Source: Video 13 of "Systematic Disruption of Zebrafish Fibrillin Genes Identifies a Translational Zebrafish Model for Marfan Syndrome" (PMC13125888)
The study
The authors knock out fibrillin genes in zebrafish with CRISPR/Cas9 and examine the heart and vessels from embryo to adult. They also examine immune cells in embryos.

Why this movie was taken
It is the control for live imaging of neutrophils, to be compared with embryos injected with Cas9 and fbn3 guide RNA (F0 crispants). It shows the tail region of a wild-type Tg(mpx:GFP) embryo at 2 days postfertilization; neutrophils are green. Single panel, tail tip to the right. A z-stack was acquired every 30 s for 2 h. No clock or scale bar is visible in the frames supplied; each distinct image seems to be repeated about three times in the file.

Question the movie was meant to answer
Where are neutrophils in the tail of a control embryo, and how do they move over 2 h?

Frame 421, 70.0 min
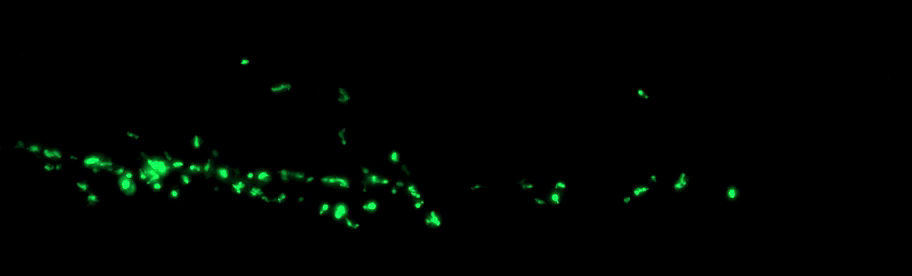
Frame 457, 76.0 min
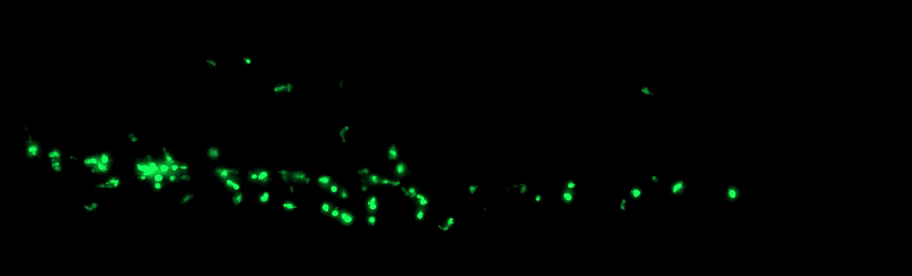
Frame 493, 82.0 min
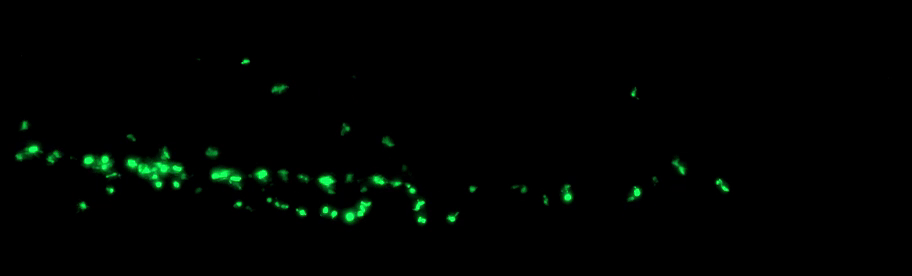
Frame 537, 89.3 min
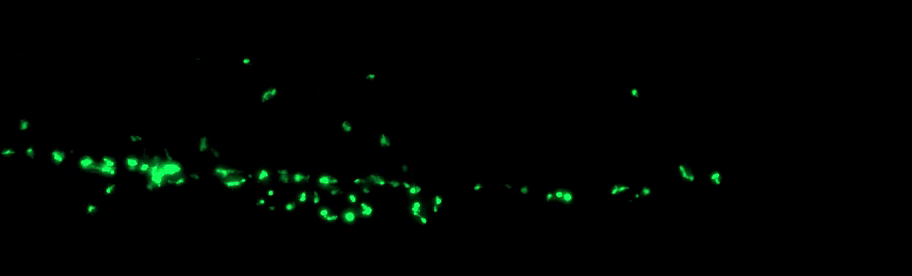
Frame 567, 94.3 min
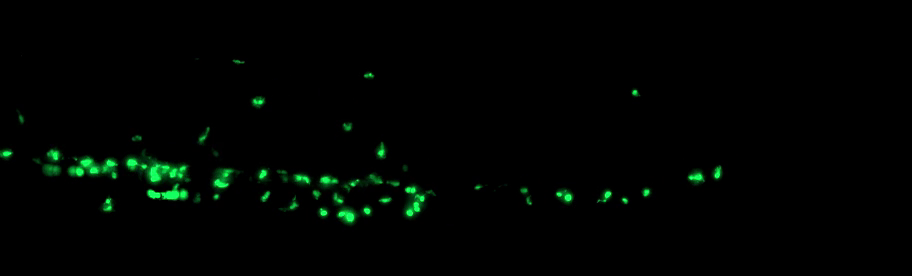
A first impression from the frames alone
A reused stopping point on the dorsal route, each departure coinciding with a body farther dorsal. Seen: bright cells stop at nearly the same place at 70-72.5, 86.5-87.5 and 107-107.5 min. Each disappears between two views as a body appears far dorsally. Inference: this is the mouth of an intersegmental artery, where neutrophils lodge for 1-3 min, lengthen and are carried upward. Three uses of one site in 40 min suggest a local geometric trap or adhesive endothelium. A vessel-wall matrix defect could change such a trap, so it is a concrete comparison for fbn3 crispants.

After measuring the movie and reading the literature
Neutrophils pause at one small vessel's likely mouth
In one normal zebrafish embryo's tail, three circulating neutrophils halted for about 0.5 to 3 minutes at the same spot on the roof of the main artery, crept upward, then vanished as a cell appeared higher up, as if each had squeezed into the narrow mouth of a side vessel.

What could not be tested comes first. The movie has no vessel label, no depth and no intervention, so the vessel and the cause of the stops are inferred, from one embryo.

Moving cells are recorded during a z-stack as strings of beads; 42 long trains were detected. The upper route is very probably the dorsal aorta. Just above it, at x about 195, three circulating neutrophils stop, for six, three and two images. 3 of 3 arrive without a neighbouring precursor, edge dorsally, and are gone in the next image as a body appears farther dorsally. These are the three largest jumps in that lane in two hours. Signal is roughly conserved in only 1 of 3, where the cell is also caught midway; in the other two the dorsal body has 33-45% of the lost signal. Depth or flattening might explain that, but their identity rests on timing. The second stop includes a slow resident cell that remains.

That this lane is an intersegmental vessel is supported by another cell, at 30 min, whose beads within one stack trace a bent path from near the aorta to y about 62, about 40 px trunkward.

Is the site special? Evidence is mixed. For: a stop precedes 3 of 3 passages here and 0 of 5 elsewhere, where predicted mouths held no stopped cell in the preceding eight images (p 0.018, post hoc). Against: three of eight passages through one vessel arises by chance 21-32% of the time; cells elsewhere were seen mid-vessel in two successive images; and 2 of 5 abrupt stops along the aorta were at other places, one with no detected dorsal body and one that became a long stay. Left and right vessels may also overlap in the projection. The first reader's stopping point and vessel-mouth reading therefore hold up; "a local trap or adhesive endothelium" does not go beyond a possibility.

Nearest published result: arterial intersegmental vessels at 2 dpf narrow ventrally and restrict red-cell entry (PMC10721208); red cells fit tightly in these vessels (PMC5747476). A larger neutrophil pausing there is expected. What remains is the direct sight of minute-long neutrophil stops.

The source text, Figures 4 and 6 and the supplement text do not mention it. The proposed fbn3 comparison cannot be made from these files: long trains number 3, 0 and 0 in the sibling movies. Next: fast imaging with a vessel reporter, measuring mouth diameter against dwell in several embryos, with and without CD18.

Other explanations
1. Adhesion at an activated endothelial patch: 25%. For: dwell differs several-fold (2 to 6 images), and 1 of 5 abrupt stops, at (386,154), turned into a long stay. Against: dorsal creep in 3 of 3 before release fits pressing into an opening. Untested; may act together with calibre.
2. Dorsal bodies are different cells: under 5% for departure 2, about 15-20% for 1 and 3 (gain only 33-45%; slow dim cells visit the same dorsal spot at other times, D trace). Against: same-interval timing in 3 of 3.
3. Left and right ISVs of one segment superimposed: 30-35%. For: the stop-2 cell is about 2.3 times brighter and its dorsal body bright at (172,62), while bodies 1 and 3 are dim and both rest at (213,62). That would make it 2 uses of one mouth and 1 of its partner. Depth cannot be recovered.
4. Tissue crawlers: under 5% for the three departing cells, which arrive with no adjacent precursor. The companion at stop 2 is a slow resident.
5. Artefact (repeats, drift, focus): under 2%. Repeats removed; neighbouring cells do not jump.

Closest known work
Nearest, PMC10721208 (passages read): 2 dpf zebrafish trunk; dorsal-to-ventral narrowing of arterial ISVs restricts red-cell entry. Same place, age and likely mechanism. Left as new: neutrophils rather than red cells, and stops of 0.5-3 min seen directly, 3 events in one embryo.
PMC5747476 (passages read): red cells and ISV arteries are both about 6 um; cells squeeze and occlude, to different extents in different vessels. Differs: red cells, 4 dpf, sub-second intervals.
PMC8453019 (passages read): CD18-null larvae have more circulating neutrophils; normally few circulate. No mouth stops in the passages read.
PMC7491649 (passages read): mfn2-null neutrophils accumulate in trunk vessels; different genotype and question.
PMC10495839, PMC12340613, PMC11710454 (abstract openings only): capillary stalls, some by neutrophils, in mouse brain.

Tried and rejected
Bright-pixel count at the site alone: also catches a bead-train at 66.5 min and slow tissue cells at 95-102 and 116-118 min. Signal conservation as proof of identity: works in 1 of 3. Excess reuse of one vessel: not significant (21-32% by chance). Unique stop site along the aorta: rejected, 2 of 5 abrupt stops lie elsewhere. Absence in sibling movies as evidence about fbn3: rejected. The detector gave 7, 0 and 4 hits there against 6 in the main ISV band; six were viewed: the four in mmc13 are passing cells or trains, the two in mmc15 are separate cells in a crowded area.

